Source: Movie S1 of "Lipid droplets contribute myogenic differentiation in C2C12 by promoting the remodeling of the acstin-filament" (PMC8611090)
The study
The authors work with C2C12 mouse myoblasts in culture and ask what lipid droplets, the fat-storing organelles of the cell, do in muscle cell differentiation and in the actin cytoskeleton. They raise the lipid droplet content by incubating cells with oleic acid for 12 h ("loaded" cells); control ("unloaded") cells get bovine serum albumin instead.

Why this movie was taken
It is the live migration assay. Cells were seeded in separate wells of a culture insert in one dish, treated, and the insert was removed, leaving a cell-free gap between two cell sheets, one at the top and one at the bottom of the frame. The movie compares loaded and unloaded cells, probably one on each side of the gap, but no label says which side is which. Transmitted light (DIC), no fluorescent marker, at 37 °C and 5% CO2. One image every 15 min for about 2 days; the red clock starts at 0 and ends at 1 day 23 h 30 min. Scale bar 100 µm.

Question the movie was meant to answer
How do the cells at the two edges of the gap behave over two days, and do the two sides differ?

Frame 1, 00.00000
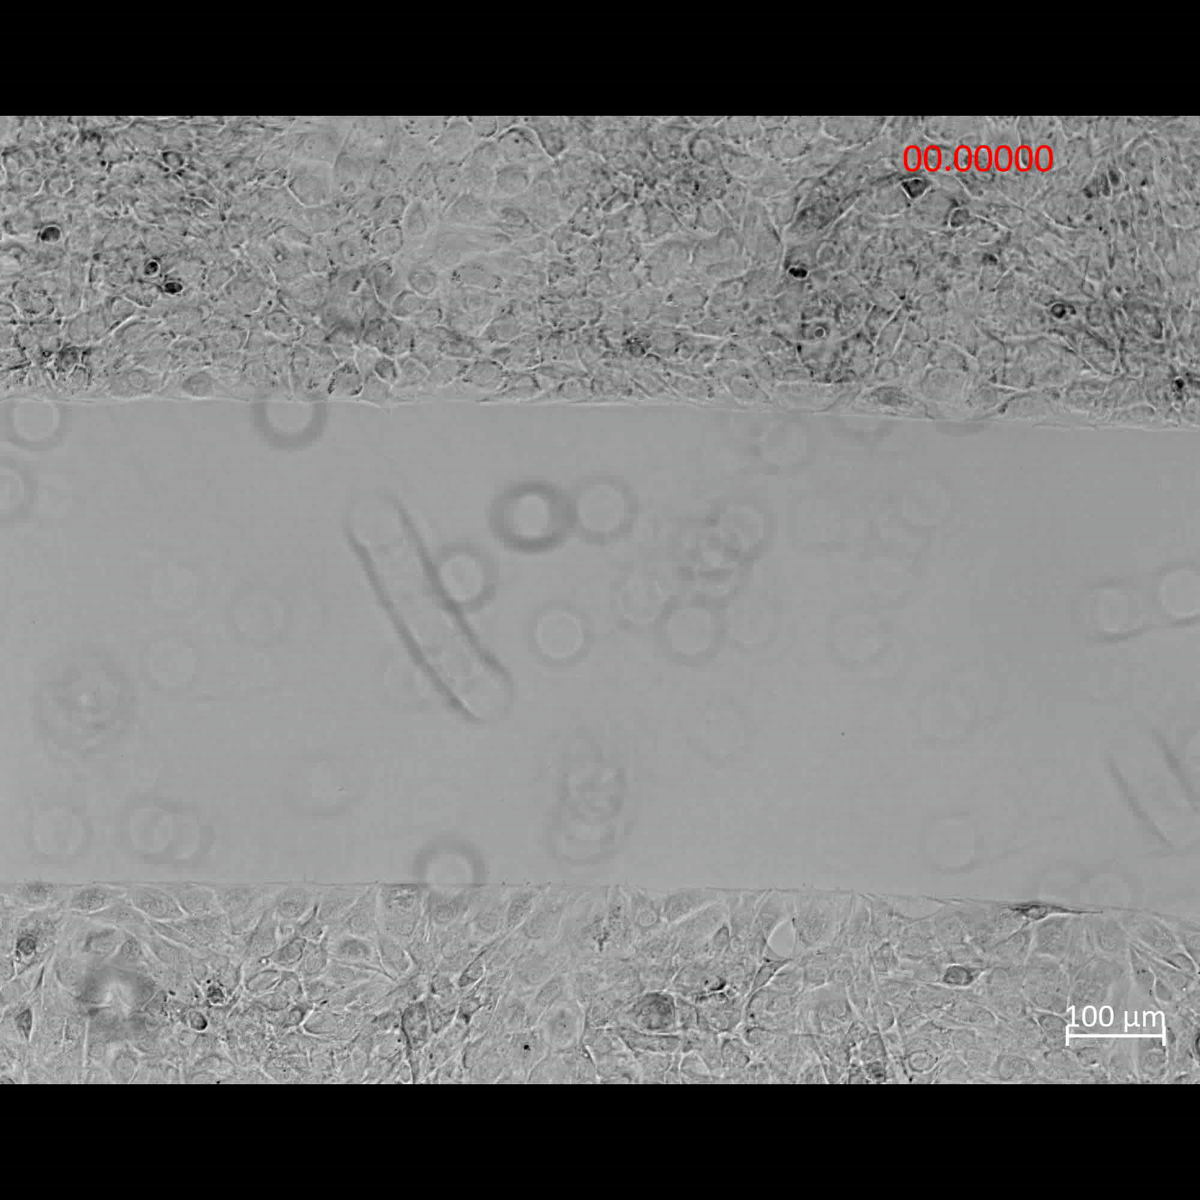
Two sheets of C2C12 myoblasts, the proliferating, motile precursors that can fuse into myotubes, face a cell-free strip about 0.5 mm wide. In a gap like this, myoblasts that lose neighbours on one side typically polarise toward the open space: actin polymerisation pushes out a lamellipodium, new adhesions grip the substrate, and actomyosin contraction pulls the rear forward. Followers move into the space behind them, and division adds cells. Oleic acid is esterified into triglyceride and stored in lipid droplets, so the assay asks whether a larger droplet store alters this actin-driven migration.

Migration has not visibly begun. Both margins still keep the straight outline of the insert wall, with edge cells lying flush along it and no broad lamellipodia reaching out. The blurred rings and rods over the gap lie out of focus, probably marks or debris away from the cell plane, so they are not migrating myoblasts.

The sheets already differ: the upper cells are smaller, tightly packed and perhaps piled up in places, whereas the lower cells are more spread, many of them spindle-shaped or polygonal. The upper sheet's darker, granular texture could reflect droplets, but crowding would also produce it, so I can't assign the loaded side. This density difference could itself affect how each edge advances.

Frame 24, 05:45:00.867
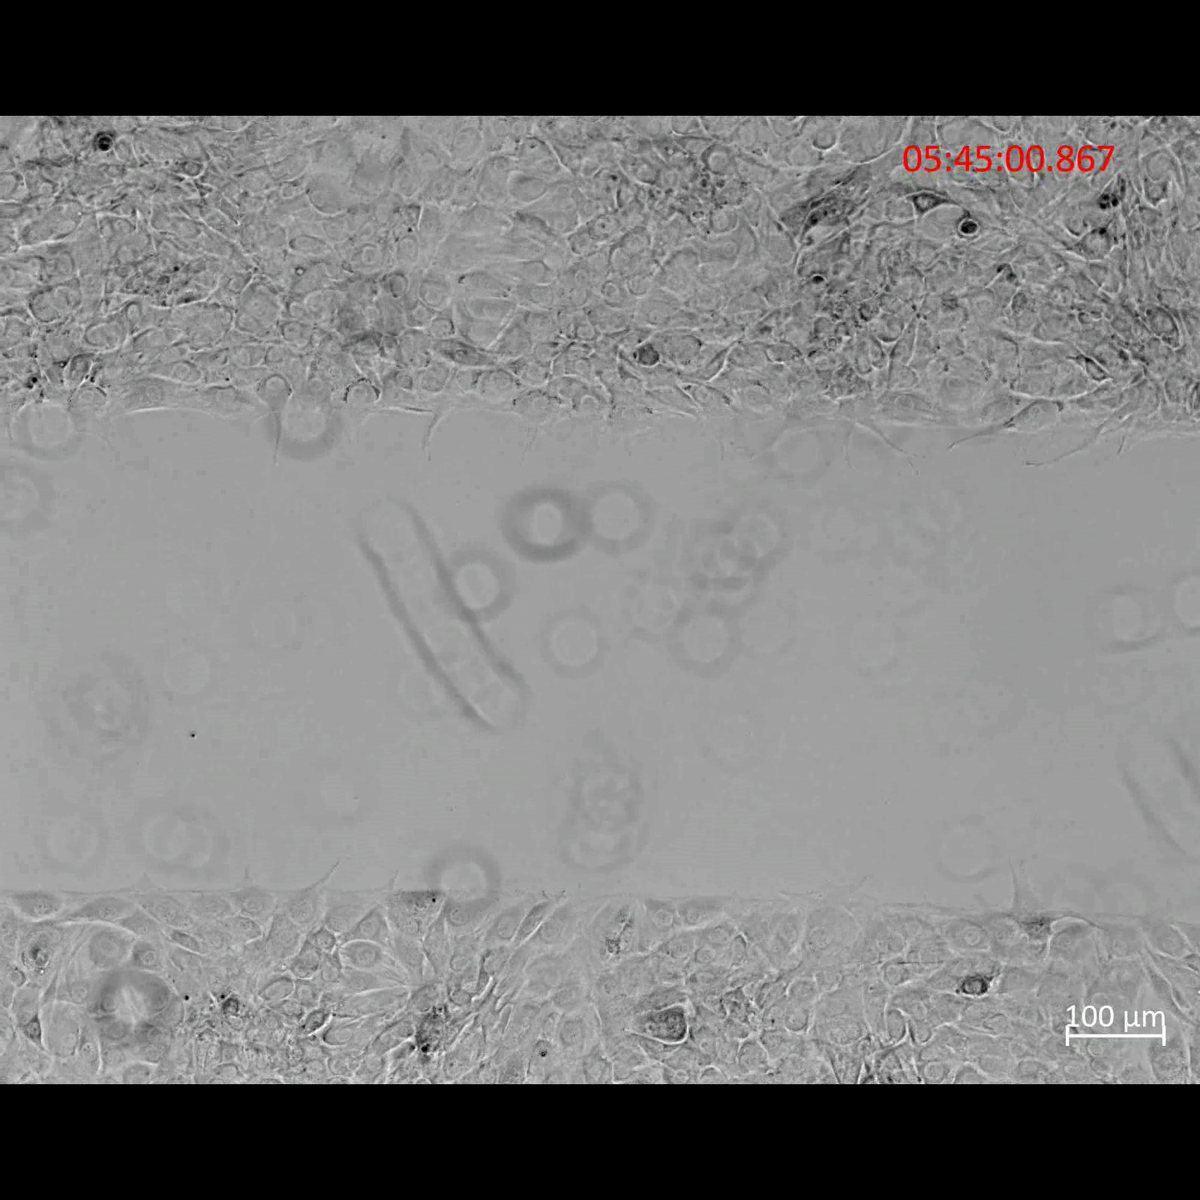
The edge myoblasts have begun to polarise into the gap, but they are probing rather than migrating: they send out processes while most cell bodies stay at the old insert line. On the upper side the first short extensions become clear at about 3 h, then lengthen into thin, often slanted processes that reach roughly 40 µm into the gap, the longest about 100 µm along its shaft. They are probably built by actin polymerisation and held by new adhesions, with too little traction yet to pull the bodies forward. The slow start may reflect the time edge cells need to loosen from neighbours and reorganise their actin. Broad lamellipodia are not evident, though thin ones would give little contrast.

The lower edge also responds, with fewer processes, so any difference is modest and could come from cell density. One spindle-shaped cell there rounds up within the first hour, stays compact for several hours, then flattens again. That is long for mitosis, and no daughters are visible, so temporary loss of adhesion is likelier. The gap has barely narrowed; the whole field drifts slightly.

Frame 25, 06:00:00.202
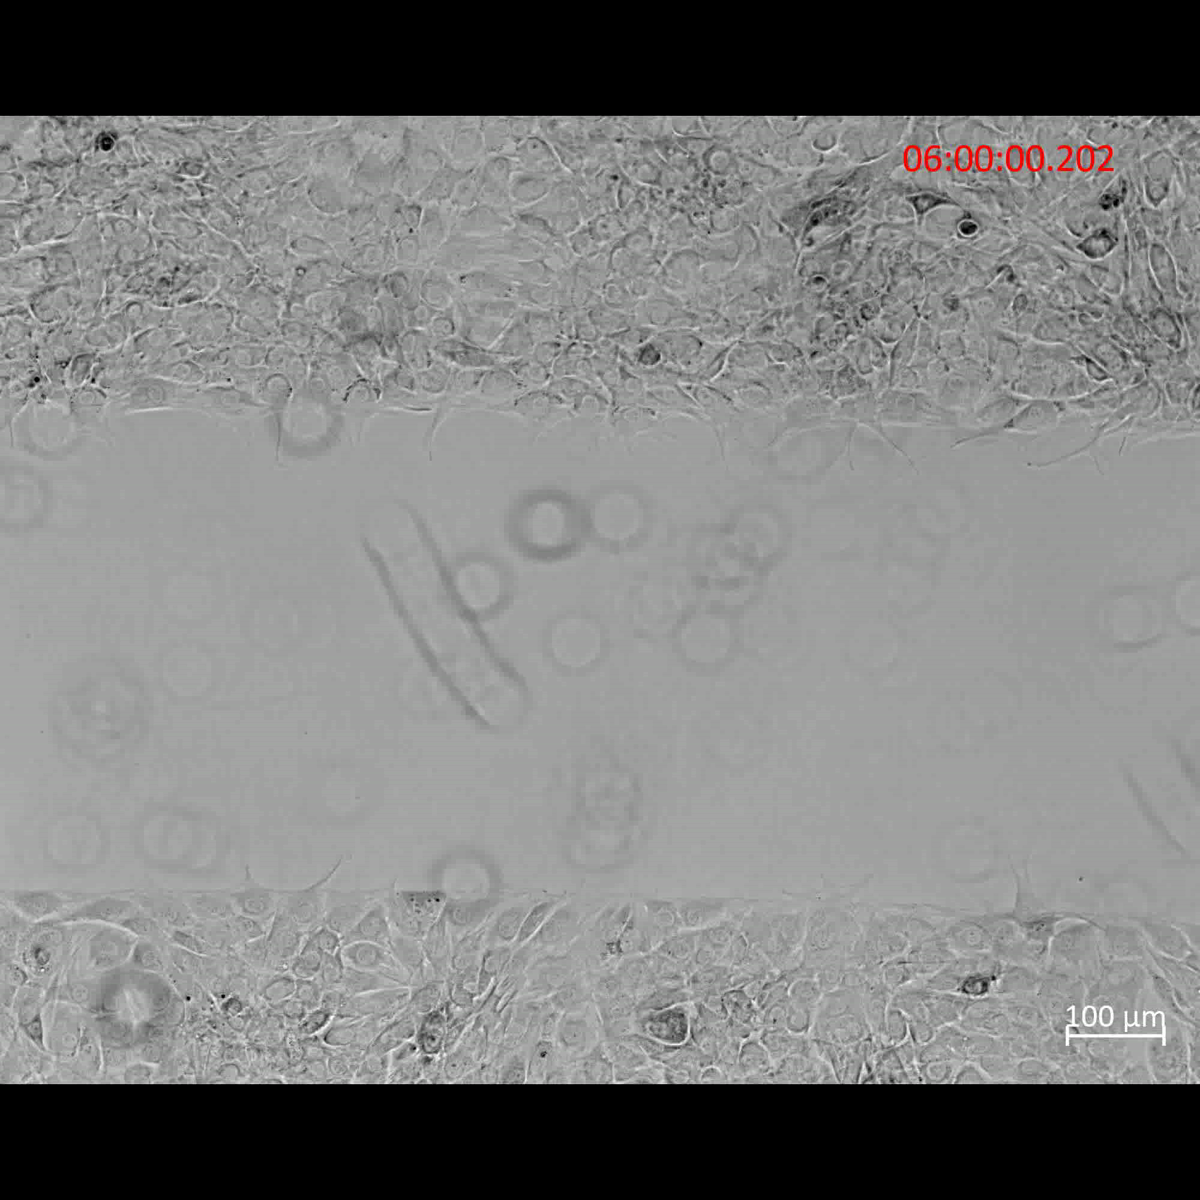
The edge myoblasts are still exploring the gap rather than moving into it. On the upper side, the tips of the longest slanted processes stay almost where they were once the slight field drift is allowed for. One of these processes has put out a short side branch within 15 min. A held tip with new branching behind it suggests local actin polymerisation from a shaft that is probably adherent, without enough pull to bring the cell body forward. The lower edge keeps its few processes with little net growth, so this interval adds no clear difference between the sides.

Deeper in the upper sheet, one cell draws in to a compact, sharply outlined diamond. This fast loss of spreading could be rounding before mitosis or a contraction that weakens its adhesion. Only later division or re-spreading would tell these apart.

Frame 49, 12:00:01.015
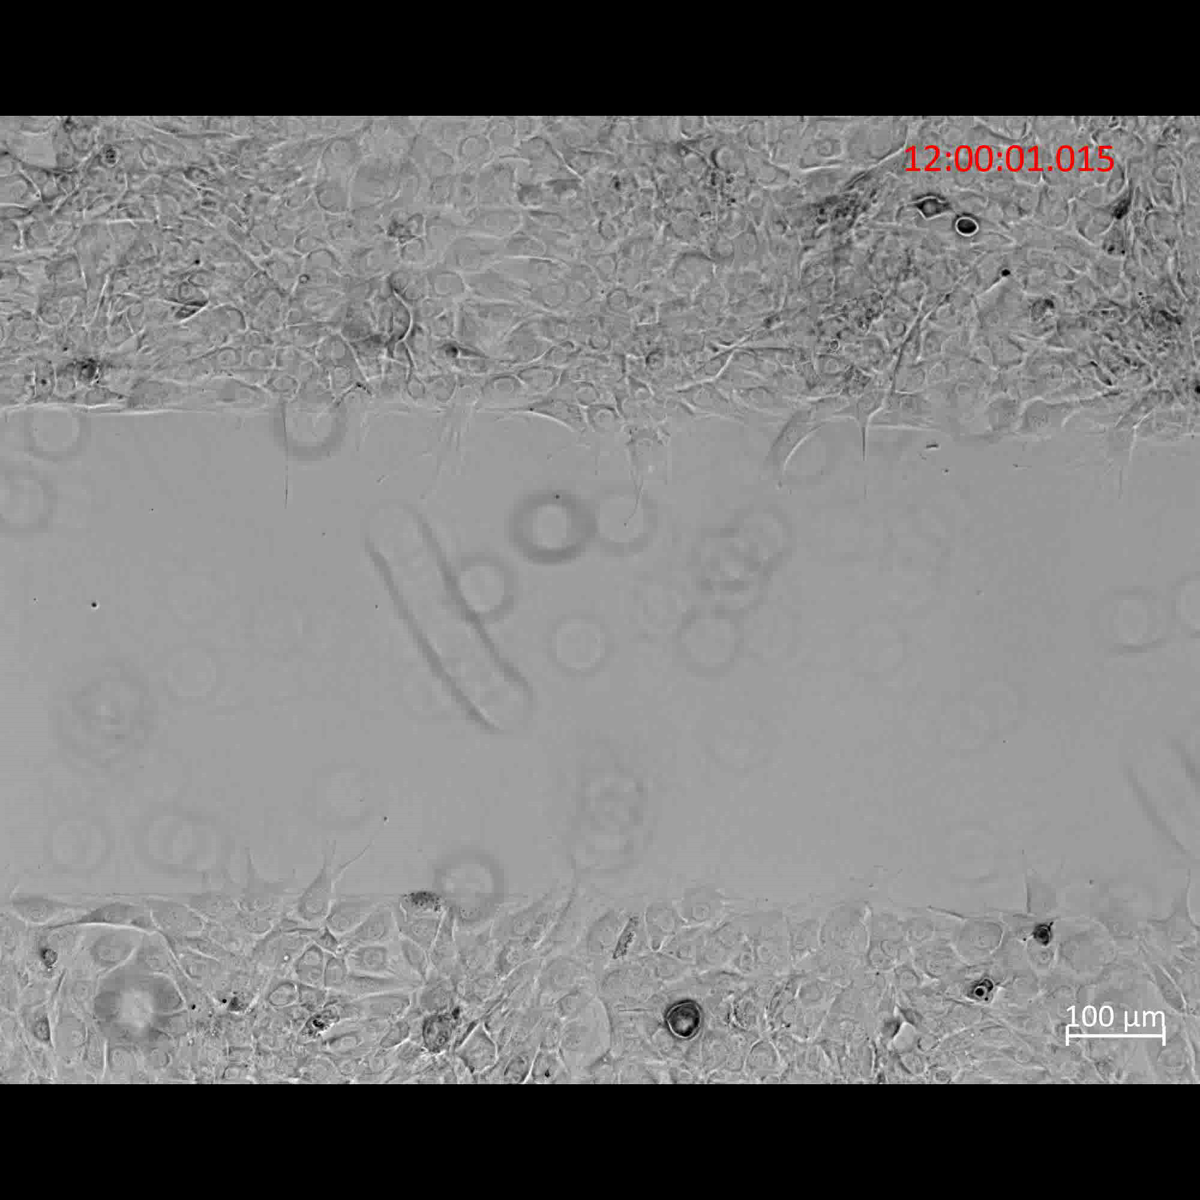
The upper-edge myoblasts are moving from probing to early migration, a few cells at a time, and one of the first to move in is a newly born daughter. Near the middle of that edge, a flat cell rounds up at 9:00, is two equal bodies at 9:15 and has re-spread by 10 h. One daughter then pushes a curved body into the gap while its sister stays at the margin. Adhesions rebuilt after division probably now transmit enough pull for it to leave the line. The longest processes on this edge reach roughly 70 to 100 µm, and a long spindle-shaped cell behind the margin seems to line up with one of them, perhaps a follower. Other processes fail: the longest slanted one has withdrawn by 12 h and left a small piece on the substrate, so its tip was held more firmly than its shaft.

The lower edge advances less, with shorter processes and one or two bodies bulging outward. Both main fronts remain near the insert lines, and cell density could still explain the difference.

Another upper-sheet cell divides at 9:00 well behind the margin, and its daughters flatten within about half an hour. In the lower sheet, one large cell stays round from about 8:30, too long for normal mitosis: arrest, death or detachment is possible.

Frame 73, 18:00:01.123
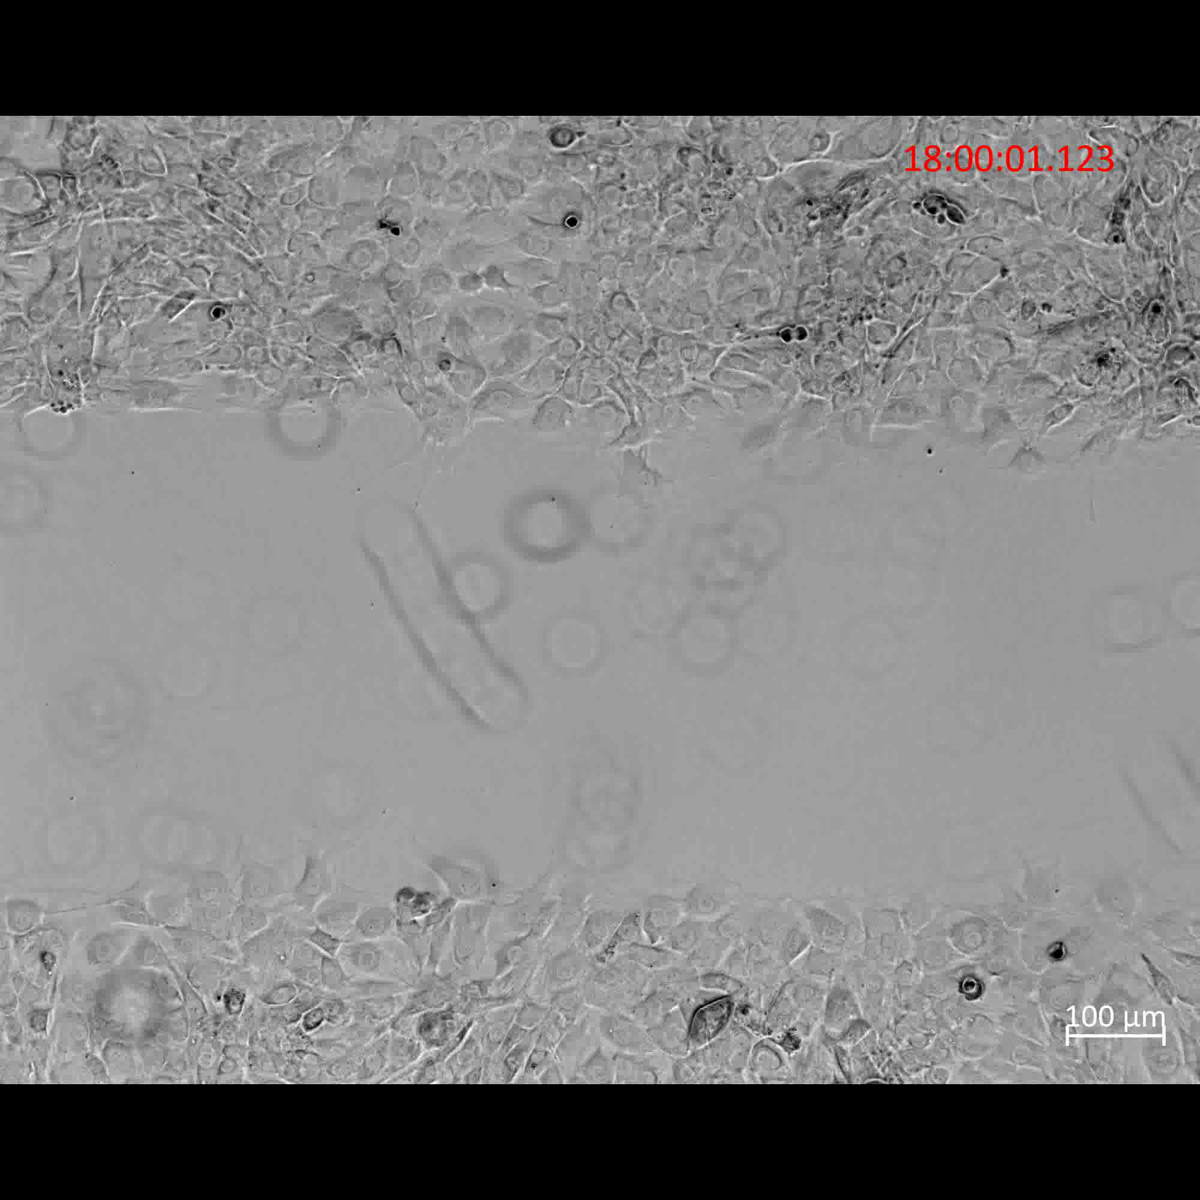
The edge myoblasts are replacing long, unstable probes with shorter, broader advances of whole cells, and division supplies a new leader. Toward the right of the upper edge, a cell rounds up at 13:45 to 14:00 and is two bodies at 14:15. The daughter on the gap side extends onto the process remnant left on the substrate, pulls its body out by 16 h and spreads into a fan by 17 h, while its sister stays in the sheet. Residual adhesive material may have guided it. Most of the needle-like processes have retracted by 18 h, though one faint process left of the middle still reaches about 80 µm. Cell bodies with short, ragged fronts now sit a few tens of µm into the gap along the middle and right, whereas the left part stays almost straight, so leading depends on local cells. The slanted daughter that had led reached out until about 15 h, then drew back.

The lower front catches up slightly, as flattened bodies with faint thin margins pass the insert line. A cell near that edge also divides, at 12:45. The gap has closed only a little.

The large round cell in the lower sheet became angular at 14 h and then oval to spindle-shaped, making death less likely; reattachment or failed division would fit. Small, dark bodies persist in the upper sheet, and a granular lower-edge cell becomes a cluster of round bodies: these are probably dying cells.

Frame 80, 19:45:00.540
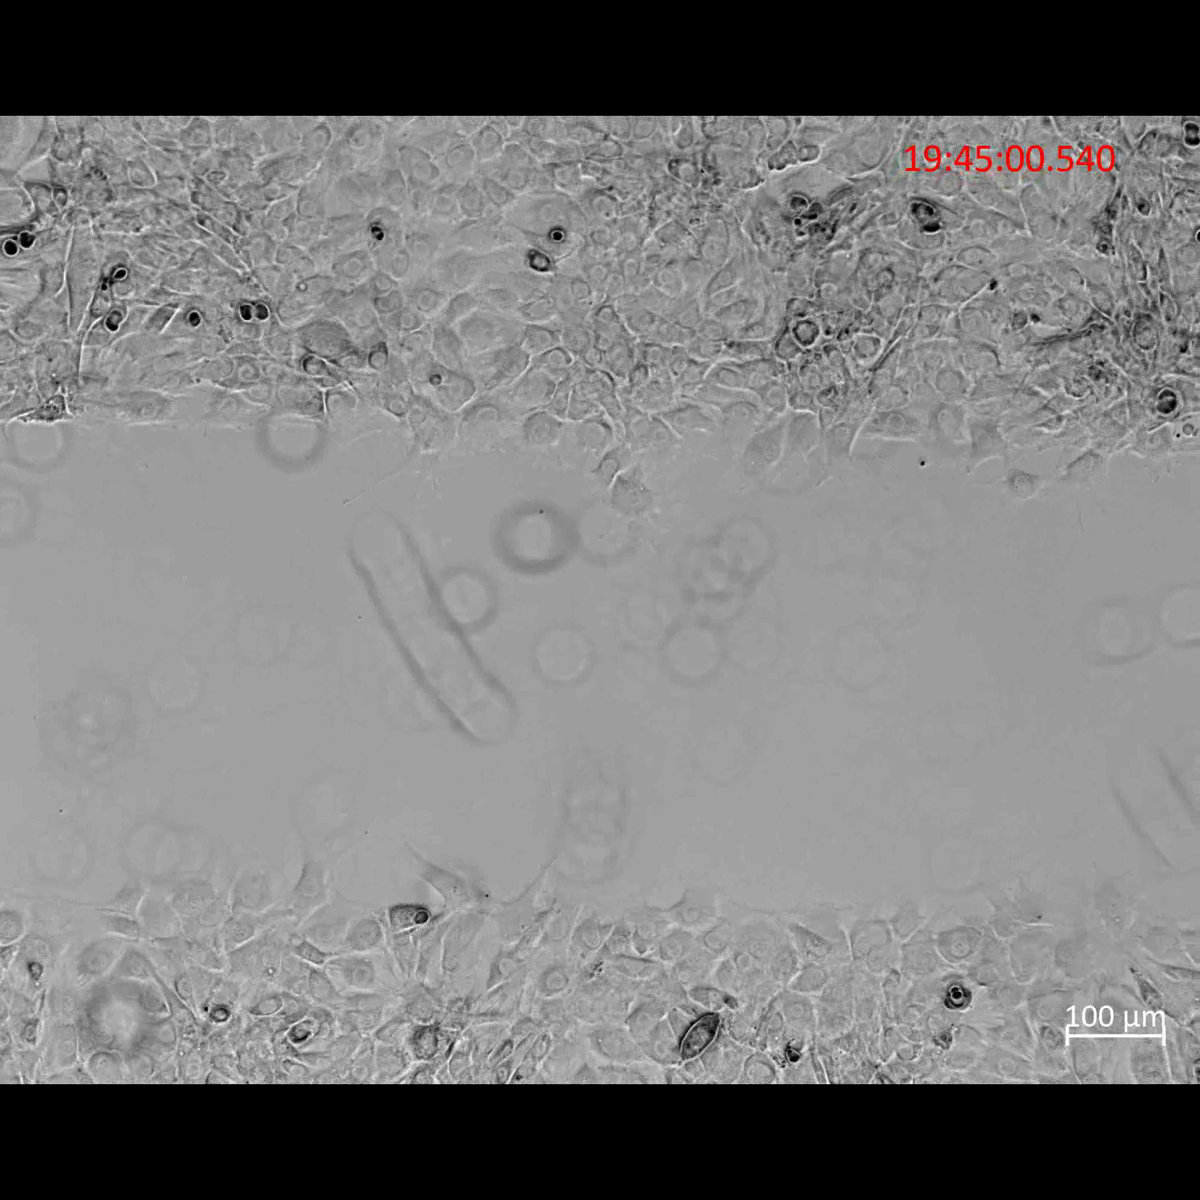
The upper sheet is adding cells by mitosis while its edge cells keep edging forward. In its left part at least two myoblasts round up and then split into tight, equal pairs within about 15 to 30 min; the clearest is single at 19:30 and paired by 19:45. Rounding loosens focal adhesions and stiffens the cortex before an actomyosin ring divides the cell. Other newly rounded cells there may also be dividing, but shrinkage is possible. The pair seen deeper on the right at 18 h has lost its compact form, fitting daughters that re-spread. The divisions lie behind the margin, so any push on the front is indirect.

Allowing for drift, upper leaders advance only about 10 to 15 µm. One edge cell strengthens the faint process that was already present at 18 h: its shaft becomes more distinct and reaches about 90 µm, with the tip held near the same place, so probing has not been fully replaced by body movement. A lower-edge cell also extends a tapered process, about 40 to 50 µm.

The lower granular cluster becomes one compact, angular body, which weakens my reading of it as a fragmenting, dying cell.

